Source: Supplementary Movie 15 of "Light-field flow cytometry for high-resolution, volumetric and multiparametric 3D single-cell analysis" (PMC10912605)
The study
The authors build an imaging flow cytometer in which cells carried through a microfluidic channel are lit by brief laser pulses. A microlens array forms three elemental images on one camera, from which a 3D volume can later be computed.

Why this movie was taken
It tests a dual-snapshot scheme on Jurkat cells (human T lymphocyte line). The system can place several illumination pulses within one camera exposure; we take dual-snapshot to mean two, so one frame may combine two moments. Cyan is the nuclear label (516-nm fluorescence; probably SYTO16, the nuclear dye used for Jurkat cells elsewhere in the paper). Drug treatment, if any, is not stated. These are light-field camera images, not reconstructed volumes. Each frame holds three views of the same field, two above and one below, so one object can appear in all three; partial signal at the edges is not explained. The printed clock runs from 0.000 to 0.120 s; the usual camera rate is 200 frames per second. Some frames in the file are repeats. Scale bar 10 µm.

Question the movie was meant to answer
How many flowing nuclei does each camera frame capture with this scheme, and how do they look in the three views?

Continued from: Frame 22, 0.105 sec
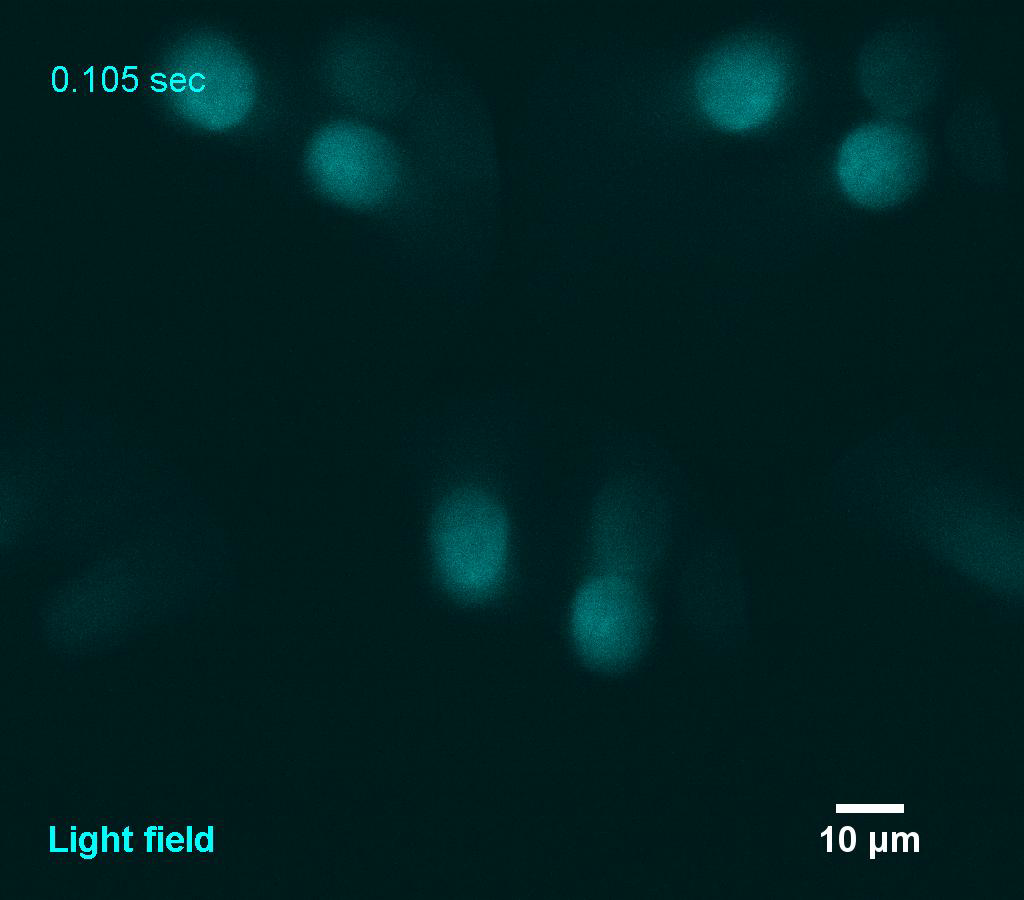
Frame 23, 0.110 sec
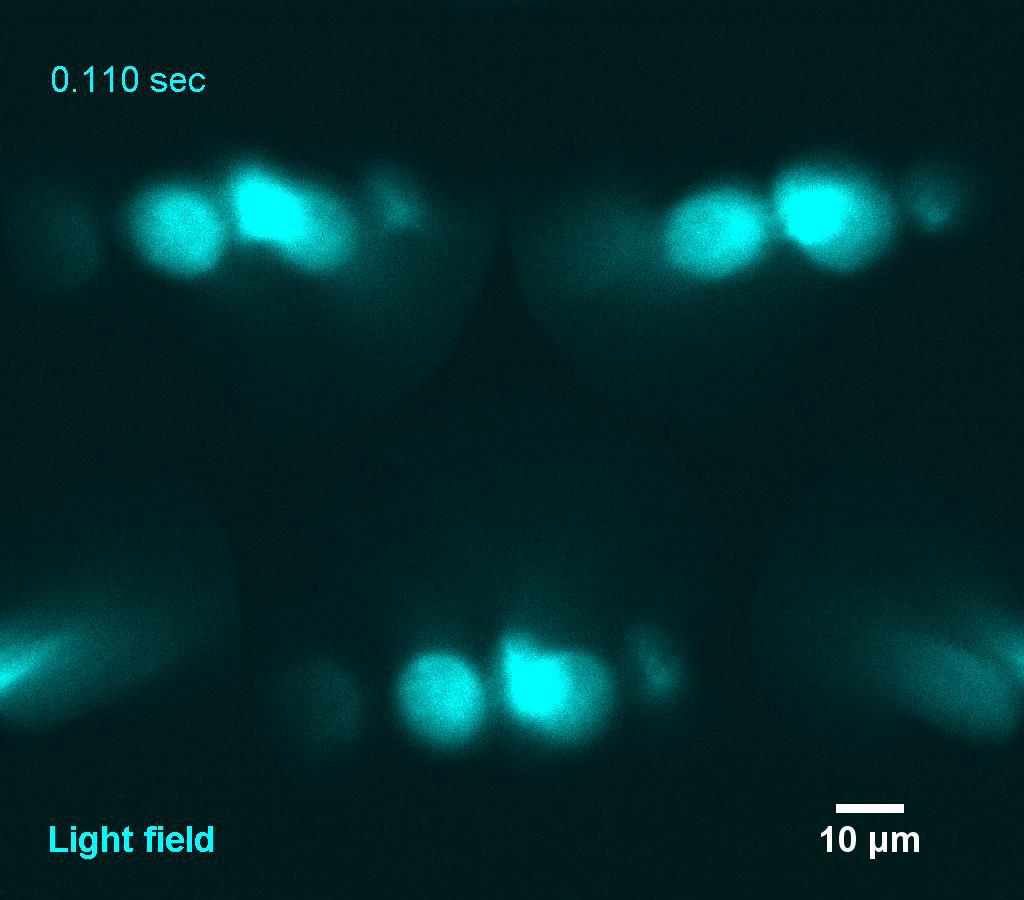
Flow has replaced the last cells within 5 ms, bringing in an irregular, probably condensed Jurkat nucleus that gives some of the best evidence yet for double exposure. This brightest body has a projection on one side. About 18 µm along the usual axis, a much fainter image shows a similar oblique, two-part shape, most clearly in the lower view. A shared unusual outline suggests one cell caught twice, although saturation hides detail in the brighter image.

The irregular body shifts against the smooth nucleus it overlaps, so they lie at different depths and need not touch. It remains intense beyond the overlap, so summed light alone does not explain its brightness. Apoptotic chromatin condensation is plausible; mitotic chromosomes or a clump cannot be excluded.

Three smooth nuclear images, one very faint, also lie 17–20 µm apart along nearly one line. Any two neighbours could be one cell, leaving the third unpaired; a third pulse is unlikely because the irregular body shows no matching inward image. The frame captures five nuclear images, probably from three cells.

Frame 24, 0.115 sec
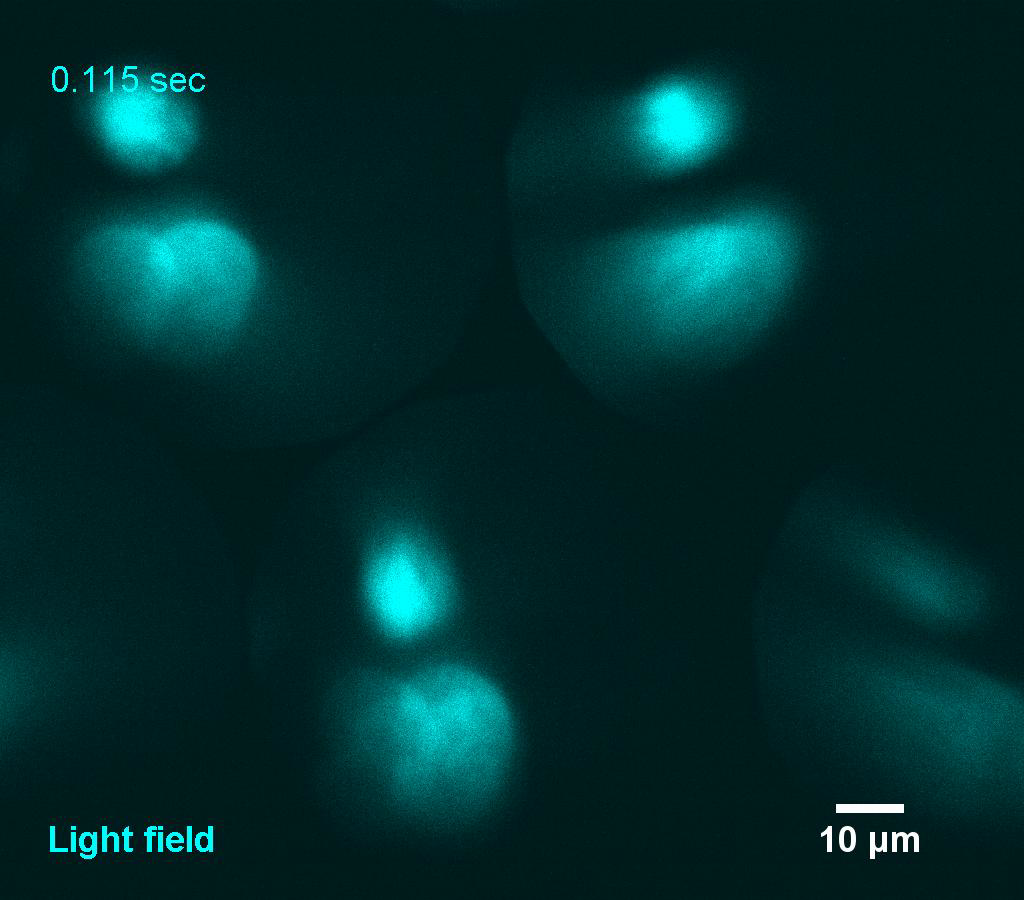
Flow has cleared all five nuclear images within 5 ms, bringing in a compact Jurkat nucleus and, on a path roughly 23 µm to the side, a broad, notched nuclear body. The body spans about 27 µm, too wide for one ordinary Jurkat nucleus. In one upper view, its two rounded parts meet in a brighter wedge, as expected where signals overlap. The dimmer part lies outward, fitting one slow cell caught twice only about 12 µm apart, perhaps near a channel wall, although no earlier pair is this close. Two overlapping cells or one large lobed nucleus remain possible, because the notch nearly vanishes in the other upper view and a further cleft appears in the lower one.

The compact nucleus, about 14–15 µm across in the upper views, has an intense off-centre core, possibly condensed chromatin or overlap. A very faint sliver lies about 19 µm outward at the field edge in at least two views, roughly along the pair axis, where a clipped second exposure would fall. It is too faint to show whether it carries the same core. No separate fragments or recognisable mitotic chromosomes appear. The frame probably captures three or four nuclear images, from two or three cells.

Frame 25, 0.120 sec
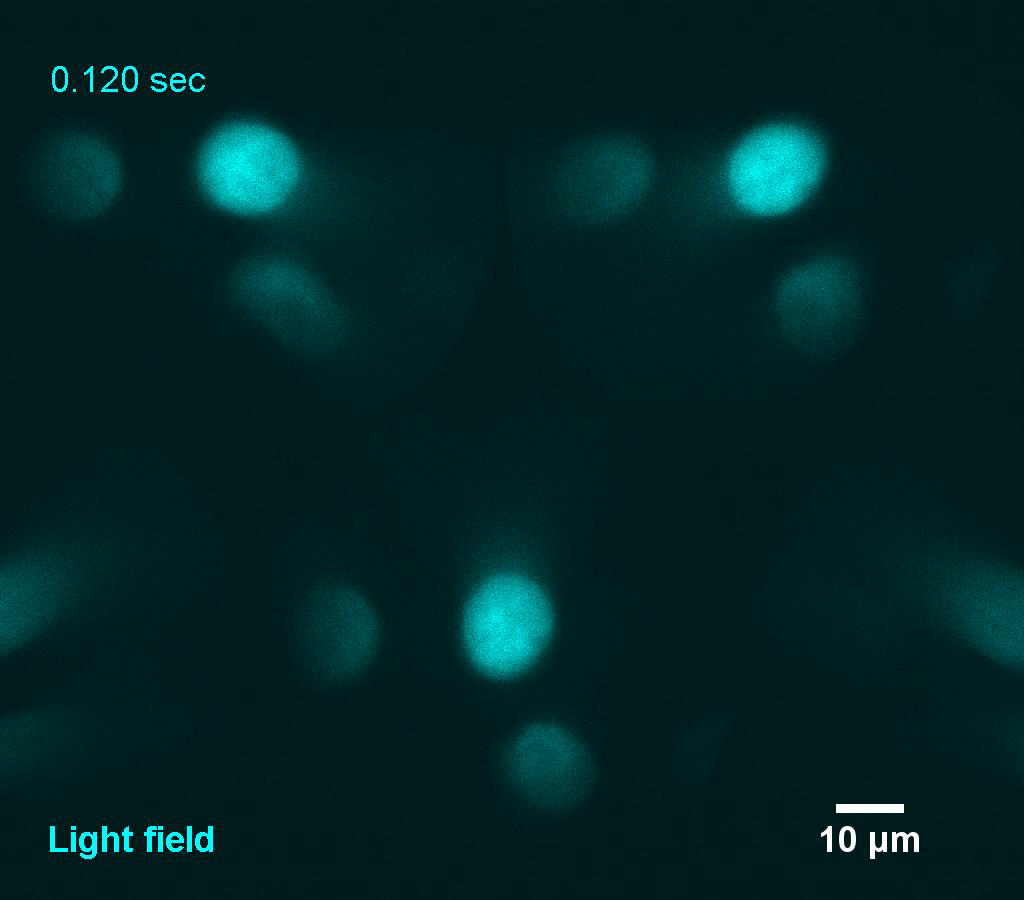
Flow has cleared the notched body and the compact nucleus within 5 ms, bringing in an ordinary Jurkat cell probably caught twice, with a dimmer cell about 21 µm to its side that was probably caught twice too. The bright nucleus is smooth and about 13–16 µm across. Its similarly rounded, several-fold dimmer partner lies about 24–26 µm away in every view, so they share a depth, although two cells remain possible.

The side nucleus is stretched in one upper view but nearly round, about 13 µm across, in the lower one, so viewing angle explains the stretch. It is dim despite lying near the middle of the pair axis, so lower dye uptake or uneven light across the channel may contribute. A faint, clipped image about 23 µm beyond it recurs in all three views, and its roughly twelvefold lower brightness is what its distance from the centre predicts, so it fits that cell's second exposure.

No nucleus shows fragmentation or mitotic chromosomes. The frame captures four nuclear images, probably from two cells. Across the frames described, counts ran from one to about five. The aligned pairs, brightness set by position and shared shapes together make double exposure the best explanation for most of them.

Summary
Jurkat cells are leukaemic T lymphocytes that grow in suspension, so flow carries them mostly as separate cells. The label, probably SYTO16, lights their nuclear DNA while each exposure samples whichever cells are passing. The cells were replaced between exposures 5 ms apart, so differences reflect different cells, not growth, division or dye uptake. The notes reach 0.120 s; the file continues to 0.205 s with new cells, not repeats.

Most nuclei were smooth and compact, about 12–16 µm across, as at 0.000, 0.030 and 0.085 s. Larger images, up to about 20 µm, passed at 0.015 and 0.075 s. Lumpy, probably fragmented nuclei appeared at 0.045 and 0.060 s, and a possibly condensed one at 0.110 s. After the notes end, bright lumps or debris passed at 0.130 and 0.170 s. None could be firmly identified as mitotic.

Nuclear images recurred in aligned pairs, mostly 17–28 µm apart, as expected if flow moved one cell between two pulses. Brightness fell steeply from the field centre along the flow, and also toward the sides of the channel, so a dim nucleus usually reports its place, not its DNA.

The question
The movie largely answers the question. Each frame described captured one to about five nuclear images, around three on average. Because most cells were probably caught twice, these represent about one to three cells.

Three findings support double exposure. Images sit 17–28 µm apart along one axis far more often than in other directions. Brightness ratios within pairs follow one bell-shaped light profile; once corrected for it, partners agree to about 25%, whereas shuffled partners differ nearly threefold. Odd shapes repeat, at 0.025, 0.055, 0.075 and 0.110 s, and clearly at 0.195 s, where an irregular nucleus appears twice. At 0.035 s the partner is nearly outside the field, and at 0.060 s the partners probably lie beyond it. The pairs at 0.045 and 0.100 s fit poorly and may be neighbouring cells.

Each nucleus usually recurs in all three views, with different tilt, stretch and depth-dependent offset, often taller in the lower view. The 0.060 s lumps persist in all three views, so they are real structure.

The authors' caption gives 5,750 cells per second. About three nuclear images in each of 200 exposures per second is nearer 600 images per second, so simple counting on the printed clock does not reproduce that figure; the movie does not show how it was obtained.

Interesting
First, the broken-up nuclei at 0.045 and 0.060 s could be apoptotic. I am moderately confident for 0.060 s and less so for 0.045 s; abnormal mitosis or debris could look similar. Annexin V, active caspase-3 and a phospho-histone H3 mitotic marker, imaged with reconstructed volumes, would separate these.

Second, the nuclei look large. One report gives whole Jurkat cells a mean diameter of 15 µm [PMC6189968]. Untreated Jurkat nuclei in the paper's wide-field movie have a median half-brightness width of about 9 µm, against about 12 µm here. If both movies used the same dye, RNA staining in the cytoplasm is a poor explanation; light-field blur, different scaling or different cells are likelier. Calibrated beads and the same cells imaged both ways would test this.

Third, larger nuclear images tended to move less between pulses, a moderate trend across the movie, as with 0.095 s against 0.085 s. Bigger cells may lag in the flow, or cells far from focus may look larger while travelling in slower layers. Confidence is low. Reconstructed depth and volume, compared with spacing and with illumination-corrected DNA signal, would test it.

